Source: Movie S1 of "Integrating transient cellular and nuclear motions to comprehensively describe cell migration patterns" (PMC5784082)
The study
The authors film single cultured cells together with their nuclei, measure how far the cell centroid and the nuclear centroid move each minute, and ask whether the two motions together can describe the different activities that make up cell migration.

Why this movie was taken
It is one of five example movies, each showing one typical migration activity. It shows an NIH 3T3 mouse fibroblast with no drug or knockdown reported, on a fibronectin-coated glass-bottom dish. Two simultaneous recordings of the same cell are overlaid in one panel: red fluorescent protein (RFP) labels the cell and Hoechst 33342 labels the nucleus. The paper does not give the display colours; from the frames, RFP appears to be magenta and Hoechst green, looking whitish where they overlap. The separate green spot outside the cell is not identified. Widefield fluorescence, 20× objective; images 1 min apart over 20 min. The file has more frames than that, so playback frames may not each be one time point. No clock or scale bar is visible.

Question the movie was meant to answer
How do the cell's outline and its nucleus each move and change shape over time, and how are the two motions related?

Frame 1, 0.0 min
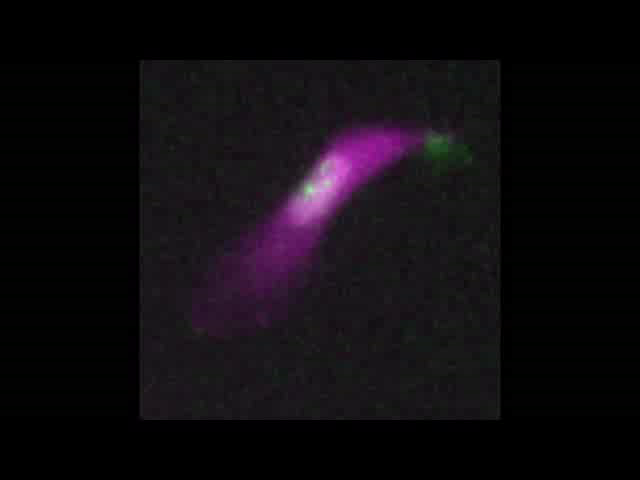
This mouse fibroblast is elongated and looks polarised, although one frame cannot show which way it is going. RFP fills the cell, and in widefield its brightness roughly follows thickness. The broad, dim end is therefore probably a thin, spread lamella, and the brighter, tapering end a thicker body drawn into a bent tail.

In fibroblasts generally, actin polymerisation pushes the lamella forward, integrins grip the fibronectin, and myosin II contraction pulls on those grips and eventually frees the rear. The nucleus is tied to actin and microtubules through LINC complexes in its envelope, so these forces can push, pull or squeeze it. It need not keep pace with the cell outline, and comparing the two centroids each minute tests how tightly they are coupled.

Here the Hoechst-stained nucleus is an oval about twice as long as wide, lying along the cell's long axis. Nuclear shape commonly mirrors cell shape; whether actin bundles beside the nucleus or the moving cell margins impose it is debated [PMC8730821]. Its few brighter spots are probably chromocenters, the clustered AT-rich heterochromatin typical of mouse nuclei. A thin RFP strand from the tail reaches a separate Hoechst-channel patch, which could be a neighbour's nucleus or debris; the tail may be anchored on it.

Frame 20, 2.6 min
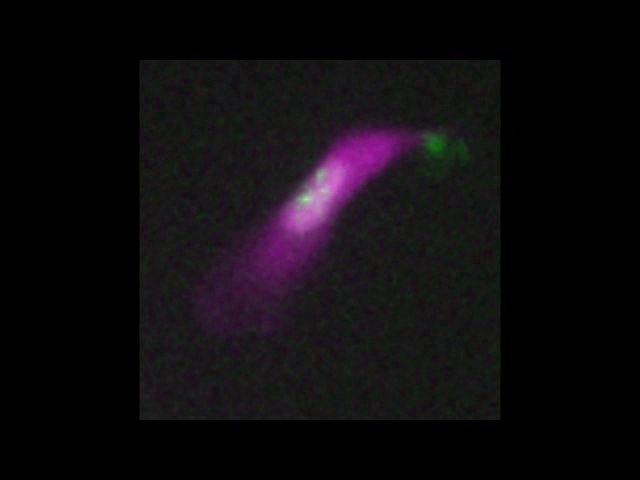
The nucleus and the thick cell body move together toward the broad end while the lamella's far edge stays in place, so the cell is shifting its contents forward more than gaining ground. The nucleus slides gradually along the long axis by roughly a tenth of its length, and the thick cytoplasm behind it keeps pace. Its brighter spots keep their spacing, so it is carried as a unit with little rotation. The Hoechst patch outside the cell barely shifts, which argues against stage drift.

The tail is already emptying. Its RFP-rich part draws back by about a quarter of a nuclear length, leaving a thin strand whose end still reaches the patch. RFP meanwhile brightens just ahead of the nucleus, so cytoplasm is moving forward too. Probably myosin II contraction draws in the rear while the strand's tip stays attached, though pulling from the front through LINC-coupled actin could move the nucleus too. The movie cannot separate these.

This supports the broad end as the front. With the front and the strand's tip both held, the nuclear centroid moves slightly farther than the centroid of the cell outline.

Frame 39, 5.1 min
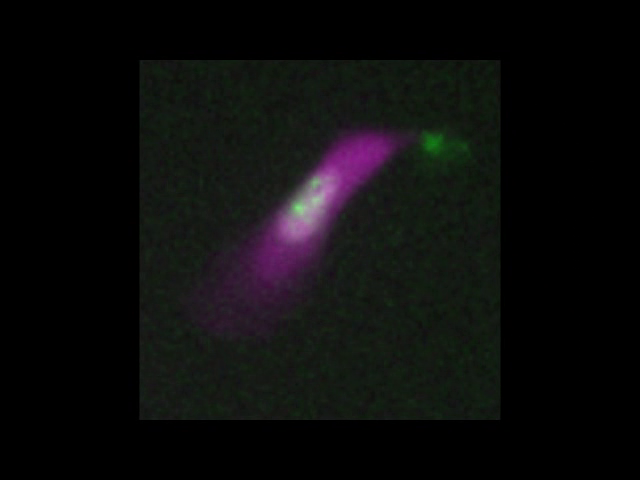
The tail loses its visible hold at the far end: by about 4 min the thin RFP strand no longer reaches the Hoechst patch, and its tip then draws back toward the cell. Some of this may be cytoplasm draining from a fibre too thin to see, because RFP also dims across the whole cell.

The nucleus travels about a sixth of its own length toward the broad end, in a steady step without a sudden jump. Its chromocenters keep their arrangement, so it is again carried without obvious rotation or stretching. The thick body behind it follows at nearly the same pace and the thinner tail shortens by more, so cytoplasm does not build up behind the nucleus. Rear contraction therefore remains possible from the start. A pull from the front is possible too; other work in NIH 3T3 fibroblasts showed actomyosin between nucleus and leading edge pulling the nucleus forward.

The dim lamella fans out, becoming about a tenth wider, but its far edge gains no clear ground. That fits actin-driven protrusion along the flanks. Because the front edge holds, the nuclear centroid again moves farther than the outline's.

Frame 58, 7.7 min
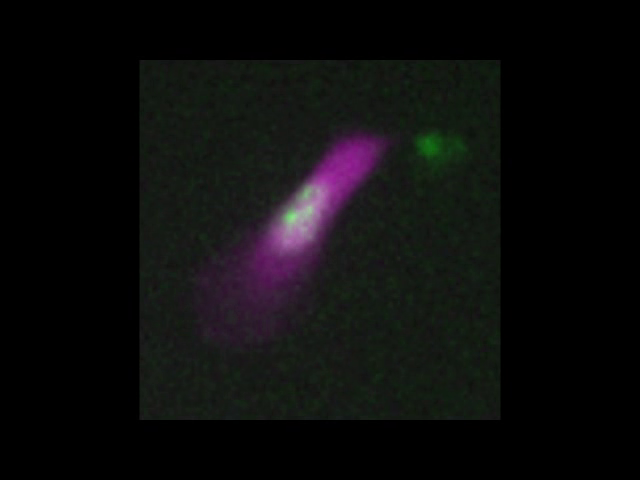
The rear keeps drawing forward, and the thin strand that marked its old attachment disappears. The blunt end of the thick body moves about a fifth of a nuclear length, slightly more than the nucleus, so the distance between them shrinks a little. The faint RFP strand beyond it shortens until it is almost gone, and the bent rear straightens and narrows. That fits tail retraction, with rear adhesions weakening under myosin II tension, although an unlabelled, very thin retraction fibre could remain. The movement is gradual, without a snap-like recoil.

The nucleus advances about a sixth of its length and keeps its chromocenter pattern, so it still travels without clear rotation. Front pull and rear contraction both remain plausible. The outside Hoechst patch shifts toward the cell by about a third of the nucleus's step. A remaining fibre may be tugging it, or the field may have drifted, in which case part of the apparent advance is not the cell's own.

The lamella reshapes while growing: its far edge advances by about a tenth of a nuclear length while one corner draws in, though both lie near background. With the front now moving, the outline's centroid keeps pace with the nucleus.

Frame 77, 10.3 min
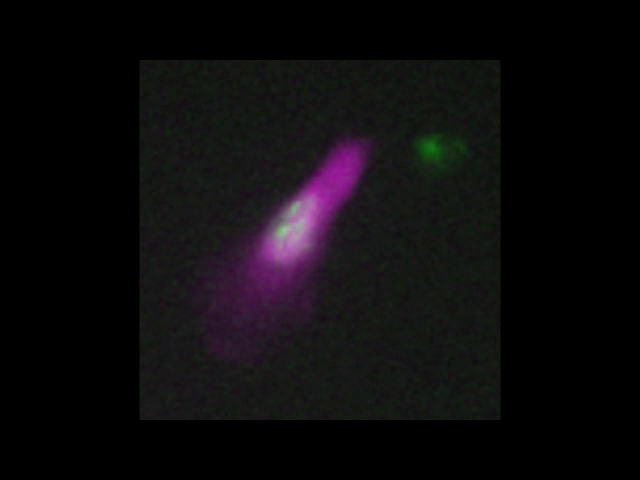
The cell moves as a whole: rear, nucleus and probably front now advance together. The nucleus moves steadily by about a fifth of its length and the thick rear by a similar amount, so the distance between them stays nearly constant.

The trailing body also narrows and its pointed corner withdraws, with no snap. That fits myosin II contraction drawing in the rear as adhesions release progressively, but a pull from the front would look similar.

The lamella's far edge advances by about a tenth of a nuclear length, mostly in the second half, while its outline becomes less rounded and one flank spreads. New actin-driven protrusion is likely, though brighter RFP may reveal thin cytoplasm already there.

The nucleus keeps its orientation and main chromocenter pair, but it has begun to round: it is about 5% shorter and 5% wider than at 7.7 min, with the same projected area. Its other spots fade as Hoechst contrast drops generally, so this need not mean chromatin change. The outside patch moves much less than the cell, so drift cannot explain most of the advance.

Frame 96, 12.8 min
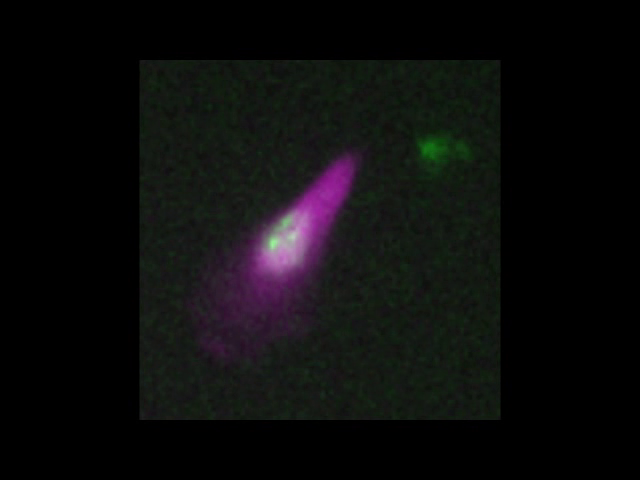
The fibroblast now rounds its nucleus clearly while rear and nucleus keep moving forward and the lamella's far edge gains little ground. The nucleus shortens by about a tenth and widens by about 6%, with little change in projected area. It is changing shape rather than shrinking, and blur would not shorten it. Its chromocenters are again distinct and show no clear rotation, which supports an imaging cause for their earlier fading.

The nucleus advances by about a fifth of its length, as in the previous interval, and the thick rear moves about as far, so the distance between them stays constant. The blunt trailing end narrows to a point, more clearly in the second half, as its corners draw in. That suggests side adhesions are releasing under myosin II tension and the remaining grip is confined to a small tip, though neither adhesions nor myosin is labelled. Rear contraction is a plausible contributor, and a front pull is not excluded.

From about 11.6 min, small brighter RFP patches appear on the lamella's margin, probably ruffles that fold cytoplasm upward instead of extending the edge. With the front nearly stalled, the nuclear centroid again moves farther than the outline's.

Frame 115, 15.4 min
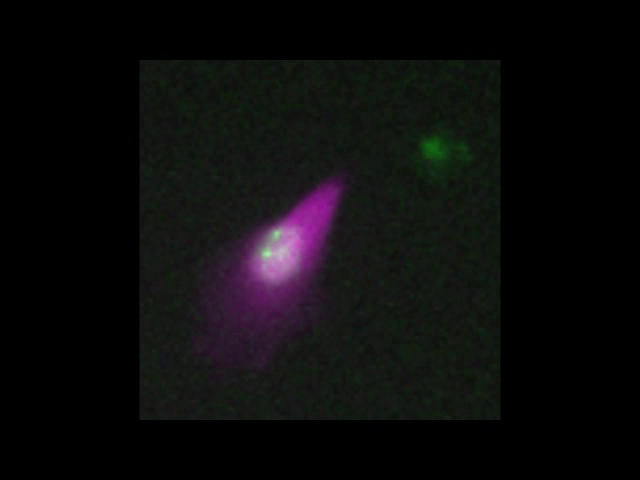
The rear now detaches faster, pulling in at about twice its previous rate. The trailing end advances by roughly two-fifths to half of a nuclear length, while the nucleus keeps its steady pace of about a fifth. The distance between them therefore closes, and the tail becomes a shorter, pointed cone. Myosin II contraction against weakening rear adhesions is the likeliest cause. The movement is spread over successive minutes, without a snap, so the grip probably releases progressively. The outside Hoechst patch barely moves, so this is real retraction.

The nucleus becomes shorter and wider again, and its main chromocenter pair sits closer together with little rotation. Widening at nearly constant area points to reshaping rather than tilt. In other fibroblast work, elongated nuclei freed from the cell stayed elongated [PMC8730821], so the approaching rear margin may be reshaping it rather than elastic recoil.

At the front, a scalloped, RFP-bright rim is clearest near 13.6 to 14 min while the edge stands still, probably a ruffle. It then fades as the edge pushes outward by about a quarter of a nuclear length, most of it after about 14.5 min. Ruffling may be giving way to protrusion, though the margin is dim.

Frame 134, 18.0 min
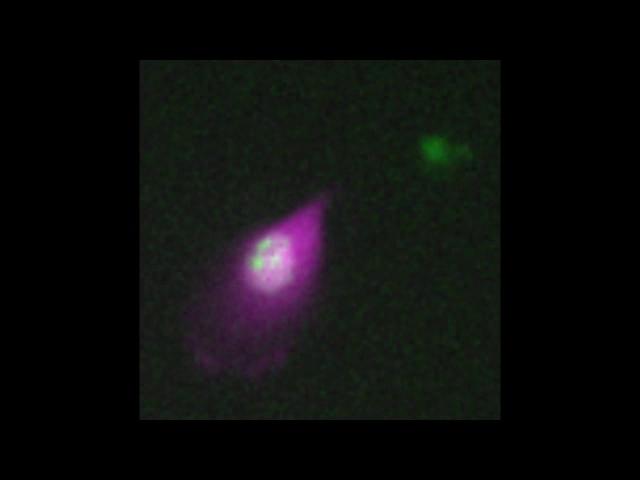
The fibroblast keeps pulling its rear in faster than its nucleus moves, and the cell is becoming shorter and more compact. The tail draws forward by about two-fifths of a nuclear length at an even pace, while the nucleus again advances about a fifth. Cytoplasm gathers beside and behind the nucleus, so the long cone becomes a short, broad one. A faint RFP thread trails from the tip and lengthens as the body pulls ahead of it, probably a retraction fibre still holding the fibronectin while myosin II draws in the body. Its own end also creeps forward, which supports progressive release rather than a snap.

The nucleus rounds a little more, mainly by widening, without clear rotation. Its chromocenters stay as distinct as before, so loss of focus does not explain the change.

At the front, the lamella advances only slightly but widens as it fills an indented flank. Bright RFP patches reappear along its margin from about 16.5 min, suggesting locally thicker cytoplasm, perhaps ruffles of actin-rich membrane. The front therefore stays active during rear retraction.

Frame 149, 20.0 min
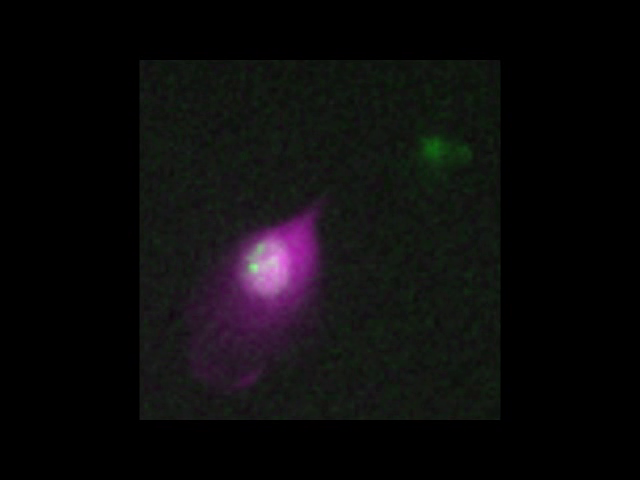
The fibroblast ends the sequence still advancing at the front while its rear closes in on the nucleus. The trailing body draws forward by roughly a quarter of a nuclear length and the nucleus by about an eighth, so rear shortening still outpaces nuclear transport. The body behind the nucleus becomes a blunt shoulder with a thin RFP-filled thread, which supports a retraction fibre holding a last grip while myosin II probably draws in the rest.

The lamella's far edge gains about a fifth of a nuclear length as one flank draws in, so protrusion narrows into a rounded lobe. The patches on its margin merge into a brighter curved rim, which fits a ruffle, though actin is unlabelled. The nucleus shows no further clear rounding or rotation. Almost all change precedes 19.3 min; repeated playback frames could explain the later stillness.

Across the movie, the nucleus keeps a fairly steady pace until this last interval. The thick rear first moves with it and later overtakes it, while the front advances in bouts, so nucleus and outline are coupled but out of step.

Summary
This fibroblast migrates by protruding a thin lamella while its nucleus and rear are carried toward it. From 0 to about 5 min nucleus and thick rear move together while the lamella's far edge stands still; the tail empties, and its thin strand leaves the outside Hoechst patch by about 4 min. From about 5 to 13 min rear and nucleus still advance at similar rates and the front advances in part. From about 13 min rear retraction roughly doubles in rate: the tail becomes a pointed cone, then a blunt shoulder with a thin thread by 20 min. Retraction is spread over many minutes, with no snap.

Overall the rear travels about 1.7 to 1.9 starting nuclear lengths, the nucleus about 1.3, and the front's dim edge about 0.6. The cell therefore shortens by about a third, and its oval nucleus becomes nearly round.

In fibroblasts generally, actin polymerisation extends the front, while myosin II, integrin adhesions and LINC complexes transmit force to rear and nucleus. None is labelled here; myosin-driven retraction with gradual adhesion release is the likeliest explanation. The authors give this movie as their example of detachment.

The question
The nucleus and outline move in the same direction but not in step, so they are coupled loosely. The nuclear centroid moves farther than the outline's whenever the front stands still (0 to 5.1 min and 10.3 to 12.8 min), leading by about a seventh of a nuclear length at 12.8 min. The outline recovers part of this by 18 min, when the rear pulls in fast and the front advances. Cell and nucleus both shorten; the nucleus shortens by about a quarter and widens by about a third at nearly constant area, mostly after 10.3 min.

The movie answers this partly. Nuclear and rear motion are clear, and the outside patch moves far less than the cell. The lead depends on the dim lamella being counted in the outline, so it is less certain. One cell cannot show which motion drives which.

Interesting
1. The nucleus rounds as the tail retracts, and its main chromocenter pair moves about a third closer along the long axis while a third spot across the axis keeps its distance. Chromatin is thus reshaped with the nucleus. A companion cell that protruded without tail retraction kept its nuclear shape. Released tension could explain this, but elongated fibroblast nuclei freed from the cell do not round up [PMC8730821], so the moving cell margin may impose it. Confidence is moderate. Confocal volumes during laser cutting of the tail, with and without LINC disruption, would test this.

2. The outside Hoechst patch shifts toward the cell as the tail strand disappears (about 5 to 9 min) and later moves partly back. An invisible fibre may have tugged it and then let go. Confidence is low, because drift cannot be excluded without a second landmark. Membrane labelling and fixed beads would test it.

3. The lamella's RFP-bright rim comes and goes: it brightens at about 11.6 to 14.5 min while the edge stalls, fades as the edge advances, and returns from about 16.5 min. Ruffling and forward protrusion may alternate. Confidence is low, because the late rim accompanies an advancing edge and RFP reports mainly thickness. Actin imaging and Arp2/3 inhibition would test this.

